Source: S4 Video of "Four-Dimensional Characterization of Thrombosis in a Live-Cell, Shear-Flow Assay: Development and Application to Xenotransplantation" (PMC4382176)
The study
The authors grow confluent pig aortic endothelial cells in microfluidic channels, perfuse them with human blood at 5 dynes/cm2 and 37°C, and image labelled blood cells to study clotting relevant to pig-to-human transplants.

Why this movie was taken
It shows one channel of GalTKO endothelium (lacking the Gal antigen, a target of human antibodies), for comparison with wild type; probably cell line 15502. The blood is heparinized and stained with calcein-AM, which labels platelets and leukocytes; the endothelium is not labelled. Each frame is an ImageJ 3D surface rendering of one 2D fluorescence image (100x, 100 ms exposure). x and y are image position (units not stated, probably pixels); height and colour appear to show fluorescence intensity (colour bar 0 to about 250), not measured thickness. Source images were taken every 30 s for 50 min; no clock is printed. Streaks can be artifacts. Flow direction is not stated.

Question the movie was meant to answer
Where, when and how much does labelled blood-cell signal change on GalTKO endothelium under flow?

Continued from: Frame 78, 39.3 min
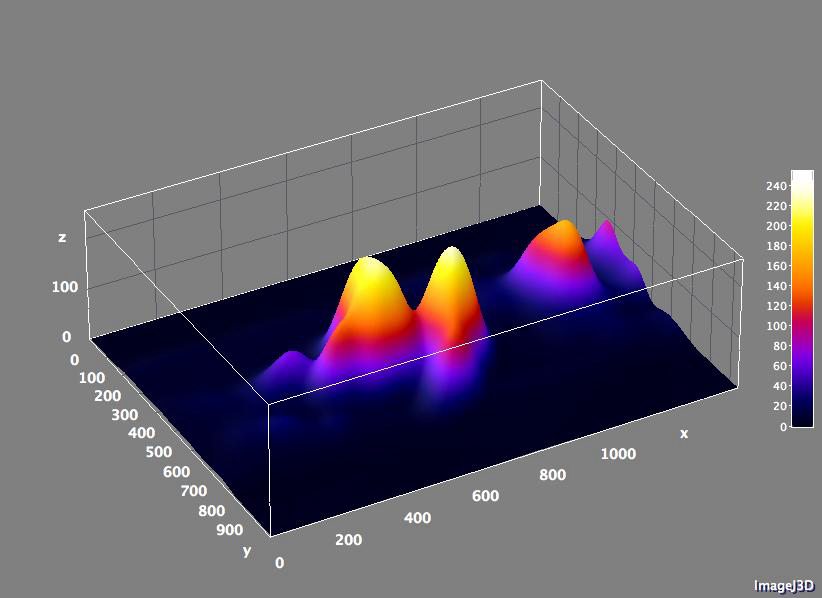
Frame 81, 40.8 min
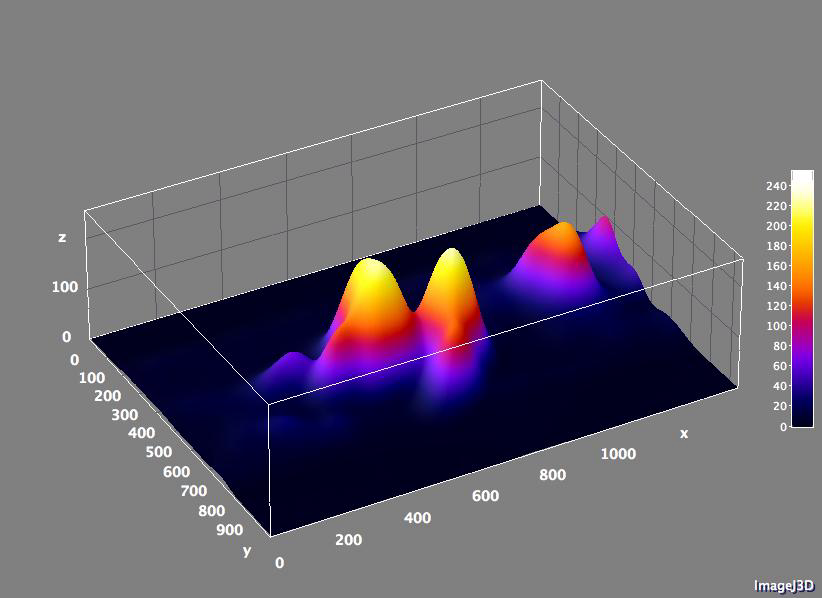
GalTKO endothelium keeps every blood-cell cluster in place against flow, and accumulation has nearly stalled over these 90 s. The two main clusters stay near 230 to 240, the signal between them holds at about 110, and the compact cluster near the oblique band keeps its shoulder without extending it. Attachment and loss are probably close to balanced, or the surface platelets have become less able to capture new ones. Dense growth near the top of the intensity scale could still be underestimated.

Only the far-edge site changes noticeably: it rises from about 90 to just over 100 by 39.8 min, then eases back slightly. That fits a few loosely held cells joining and leaving, but the change is small and a focus shift could produce it. The small peak beside the first cluster stays near 60, so its earlier decline has not continued, which argues against ongoing shedding or progressive bleaching there.

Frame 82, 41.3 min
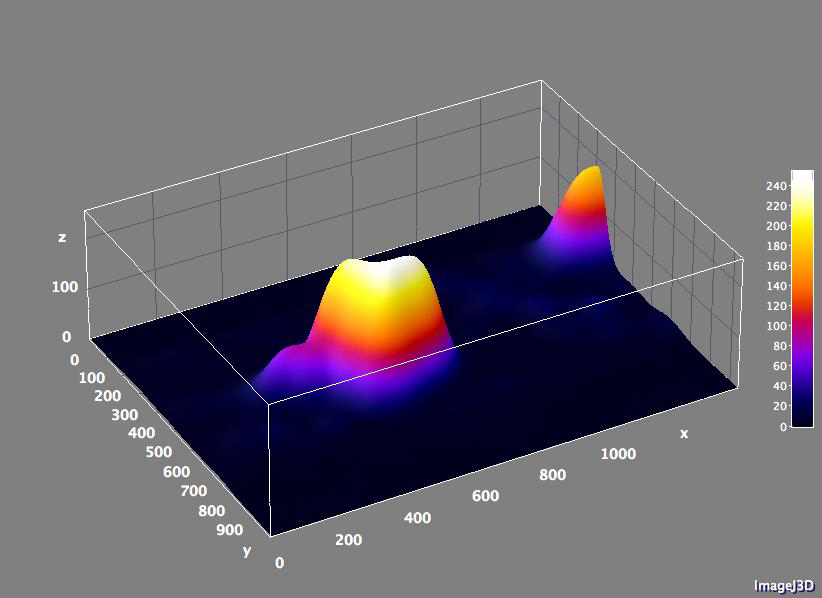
The blood-cell clusters on GalTKO endothelium abruptly break loose and shift, ending the stall. The second cluster slides into the first, and the gap between them jumps from about 110 to near 240, so the two form one broad mass. In the flat view of the same channel the first cluster is displaced too, in the same direction. The compact cluster near the oblique band leaves its site almost blank. At the far edge a body of about 180 replaces the earlier signal of about 100, cut off by the field's edge.

The displaced clusters move one way while single cells on the endothelium keep their places, so the field has not shifted. Shear pushing the clumps downstream once weak endothelial bonds fail explains this best. The fused mass covers about as much area as its two parts did before, so contraction by platelet actomyosin is not needed, though it cannot be excluded. The compact cluster was probably swept away, or partly absorbed, within 30 s. The far-edge body lies on the opposite, upstream side and is probably the edge cluster sliding into view, or a new arrival.

The small peak beside the first cluster rises to about 80 as pieces of that cluster are pushed toward it. Near-maximum intensity prevents judging whether total cell mass has grown.

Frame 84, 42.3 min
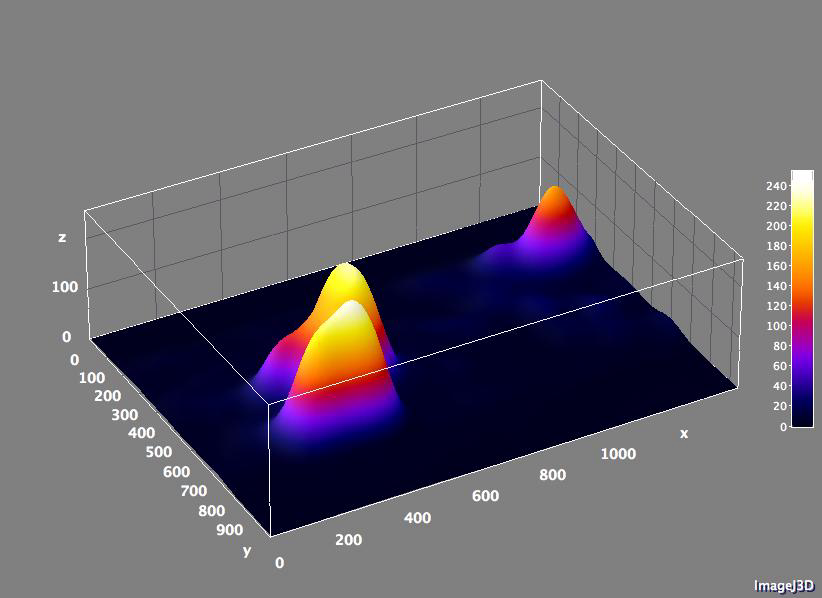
The fused blood-cell mass on GalTKO endothelium starts to come apart, so the joining at 41.3 min was not a stable consolidation. The mass nearly holds its shape for 30 s. By 42.3 min the first cluster still stands where it was at 41.3 min, near 230, while the other lobe has swung toward the channel's side wall as a separate peak near 240. In the flat view of the same channel, a narrow neck still joins the two, hidden here by the nearer peak. The combined area changes little, so the same clump has probably pivoted or slid on weak tethers under shear; loss of the lobe and capture of a new clump is less likely.

The far-edge cluster moves steadily inward, falling from about 180 to 150. A shoulder near 50 on its inner side is a fainter, blurred piece that was already beside it at 41.3 min and now moves ahead of it, perhaps still attached by strands. The first cluster's position, and the unmoved single cells around it, rule out a field shift. The small peak beside that cluster rises to about 110, probably as loose pieces of the cluster shift toward it.

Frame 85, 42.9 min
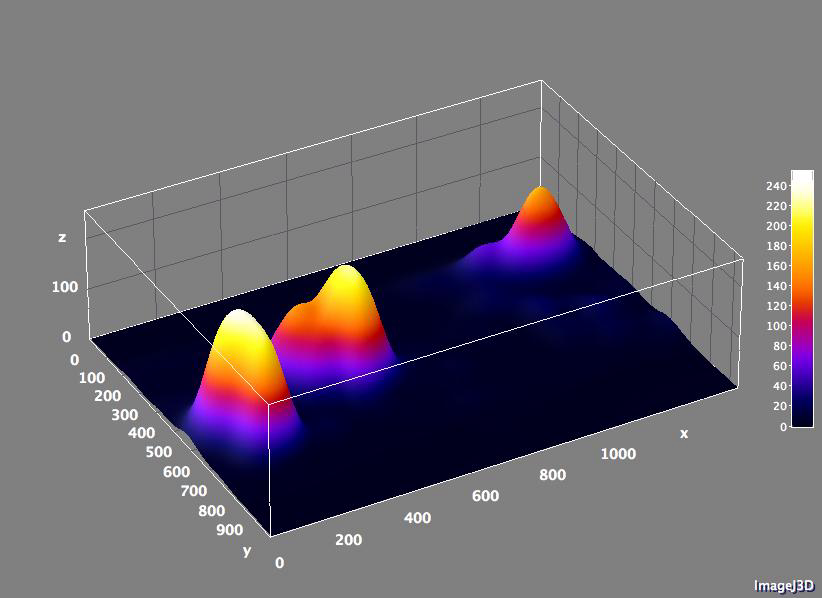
The GalTKO endothelium does not anchor all of its blood-cell clusters equally. The lobe that split from the main mass now slides or rolls well away from it, while the first cluster holds its old site near 220 to 230. The displaced peak stays compact and near the top of the scale, so the same clump has probably moved as a unit, although loss and capture of another remain possible. This continued travel argues against the pivot on a fixed tether suggested at 42.3 min. Weak bonds, perhaps GPIb with von Willebrand factor, may be breaking and re-forming under shear.

The far-edge cluster creeps in broadly the same direction with little loss of intensity, consistent with a shared flow force acting on clumps held with different strength. The small peak beside the fixed cluster climbs from about 110 to 150 and merges into its flank. Platelets shed by the moving clump or caught from flow could explain that gain, but tighter packing could also contribute.

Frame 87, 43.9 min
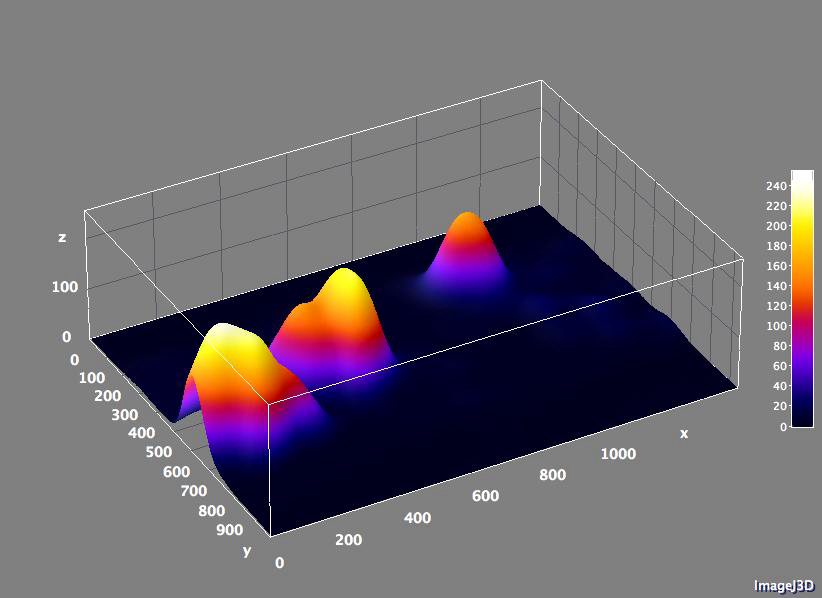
Two clumps keep travelling across GalTKO endothelium while the first cluster stays anchored, its peak near 220 and its attached shoulder near 150. The far-edge body covers about a sixth of the field in a minute, but unevenly: about an eighth of the field in the first 30 s and only a third of that distance in the next, while staying compact near 150 to 160. Its fainter leading piece disappears as it reaches that place, so it has probably merged with the body. The displaced lobe slides in a similar direction until the opposite edge cuts it off. A shoulder near 100 appears on one flank; in the flat view of the same channel it is a separate, curved, blurred streak just behind the lobe, probably another clump passing around it.

This travel is far too slow for free flow, which crosses a similar distance within one exposure, so bonds must be breaking and re-forming. The uneven steps fit a clump that slips and catches. The far-edge body is about a quarter of the channel's width long and dozens of times the area of a single adherent cell, so it is a multicellular aggregate dragged by shear, not one leukocyte crawling on ICAM-1. Leukocytes could still be among its cells.

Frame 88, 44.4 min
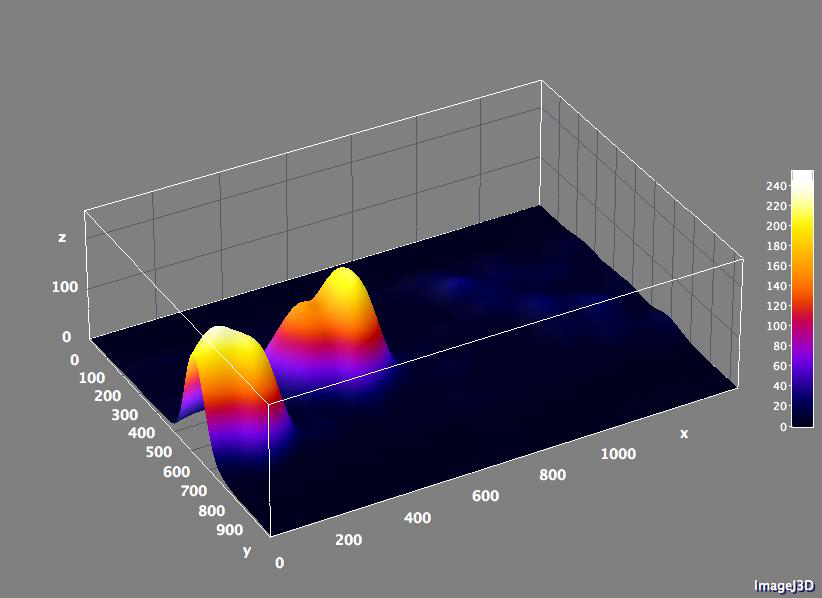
The GalTKO endothelium loses its hold on the far-edge body, while the first cluster stays anchored with its peak near 220 and its shoulder near 150. The body had been advancing in uneven, stick-and-slip steps and stood near 150 to 160. It is now gone, leaving only a faint patch of about 20, and no matching peak appears further along. Even at its fastest earlier pace it should still be well inside the field, so its last bonds probably broke and flow carried it away almost whole. In the flat view of the same channel, a small bright fragment remains where it last stood, so a few cells held on longer than the rest. Such a parting suggests that links within the clump, or between it and those cells, failed under shear.

At the opposite edge, the displaced lobe stays near 240 while the shoulder of about 100 on its flank is gone. That shoulder lasted a single frame, as expected of a passing body rather than a part of the lobe. Bright signal falls from about 8.4% to 6.8% of the channel floor, mainly through loss of the body and passage of that streak, not fading.

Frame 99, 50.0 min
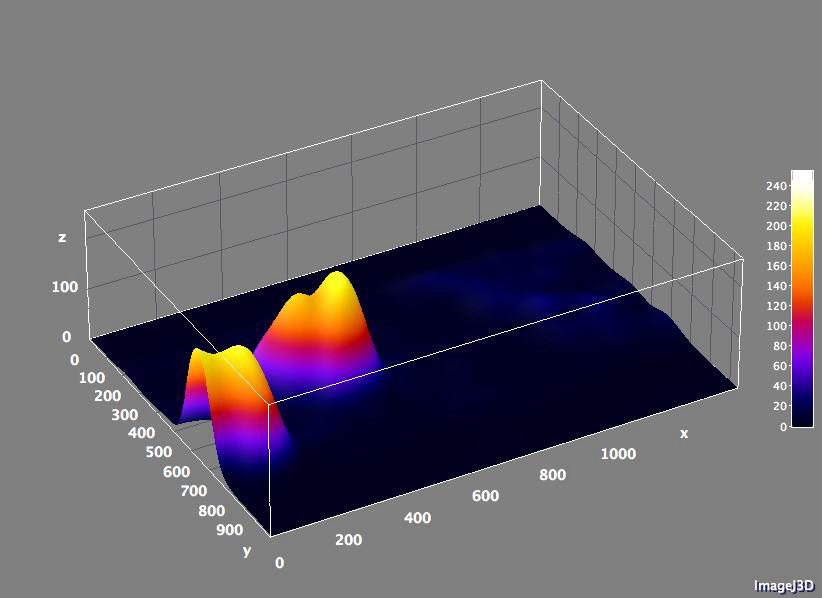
Both remaining blood-cell masses on the GalTKO endothelium now hold against flow and change only slowly. The lobe that had been sliding toward the field's edge slows to a creep, so its bonds probably re-formed or strengthened. Over several minutes its broad summit, near 240, dips in the middle and resolves into two peaks of about 210 to 220. Two parts of a large aggregate loosening or spreading would do this, but part of the mass moves out of view.

The first cluster's peak stays near 215 to 220, while its shoulder rises gradually from about 150 to 180 and becomes a distinct second peak. In the flat view of the same channel its area hardly changes, so rearrangement or tighter packing is likelier than much new attachment. The whole cluster also creeps slightly toward the same edge while single adherent cells keep their places, so it moves over the endothelium and "anchored" was too strong.

No new bright focus persists, and the oblique band stays a faint carpet of single cells. By 50 min, bright clumps cover about 6.5% of the channel floor, shaped by capture, travel and loss. Calcein alone cannot separate platelets from leukocytes within them.

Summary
GalTKO endothelium forms a living barrier under flowing human blood. Known endothelial inhibitors and heparin should limit clotting, but adhesion molecules and other pig-human mismatches could still capture cells. Through about 21 min, lasting signal stayed near background here. The flat view of the same channel (S3 Video) shows why: single cells, probably platelets, were settling as small specks, rising from about 125-135 to about 420, without stacking. Brighter bodies, including those at 12.8, 15.8 and 21.9 min, were gone 30 s later; the last was a mass nearly half the channel wide.

A small focus held from about 20.4 min became the first cluster. Two sites rose to about 180 by 28.1 min, grew in bursts to 230-240 by 31 min while smaller sites filled nearby, then largely plateaued until 40.8 min. At 41.3 min the clusters broke loose, shifted one way and collided; by 42.9 min they had separated. One lobe slid toward the field's edge, and another clump travelled inward before vanishing at 44.4 min. Two masses remained at 50 min. Capture of clumps, slow travel and loss shaped the outcome.

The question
The movie answers partly. Where: bright signal was focal, over a thin scatter of single cells. When: bright clumps first kept more than 1% of the channel floor covered from 27.6 min. How much: in the flat view they covered about 3% at 28.1 min, 8% at 39.3 min and 6.5% at 50.0 min, while peaks here rose from near zero to about 240. In the authors' wild-type channel (S1 Video), the same measure stayed above 1% from about 20.9 min and reached about 50%. That agrees with reduced, delayed thrombosis without Gal, but it is one channel of each. Heights reflect smoothed, near-saturated intensity, not thickness or clot volume. Calcein does not separate platelets from leukocytes, and clumps left the field. S3's printed clock ends at 49:00, so these times run about 2% late.

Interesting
First, clumps moved slowly and unevenly at 41.3-43.9 min, all in one direction. They were dozens of times larger than a single adherent cell, so I read shear-dragged aggregates slipping on weak bonds, not leukocyte crawling. Confidence is high for displacement, moderate for the bonds. Faster imaging with blocking of GPIb or αIIbβ3 would test this, and CD41/CD45 labels would show the cells involved.

Second, the first cluster's seed settled about 90 s before the large mass arrived at 21.9 min, and a thin strand joined the two. Adherent cells may have briefly tethered the mass and later caught other clumps, since growth came in jumps. One case is weak evidence; tracking many foci and passing clumps would test it.

Third, the faint oblique band is a carpet of small specks that spread early but never became a large mass. It might mark a gap or border in the endothelium where platelets stick singly. VE-cadherin, collagen and platelet labels would test it.

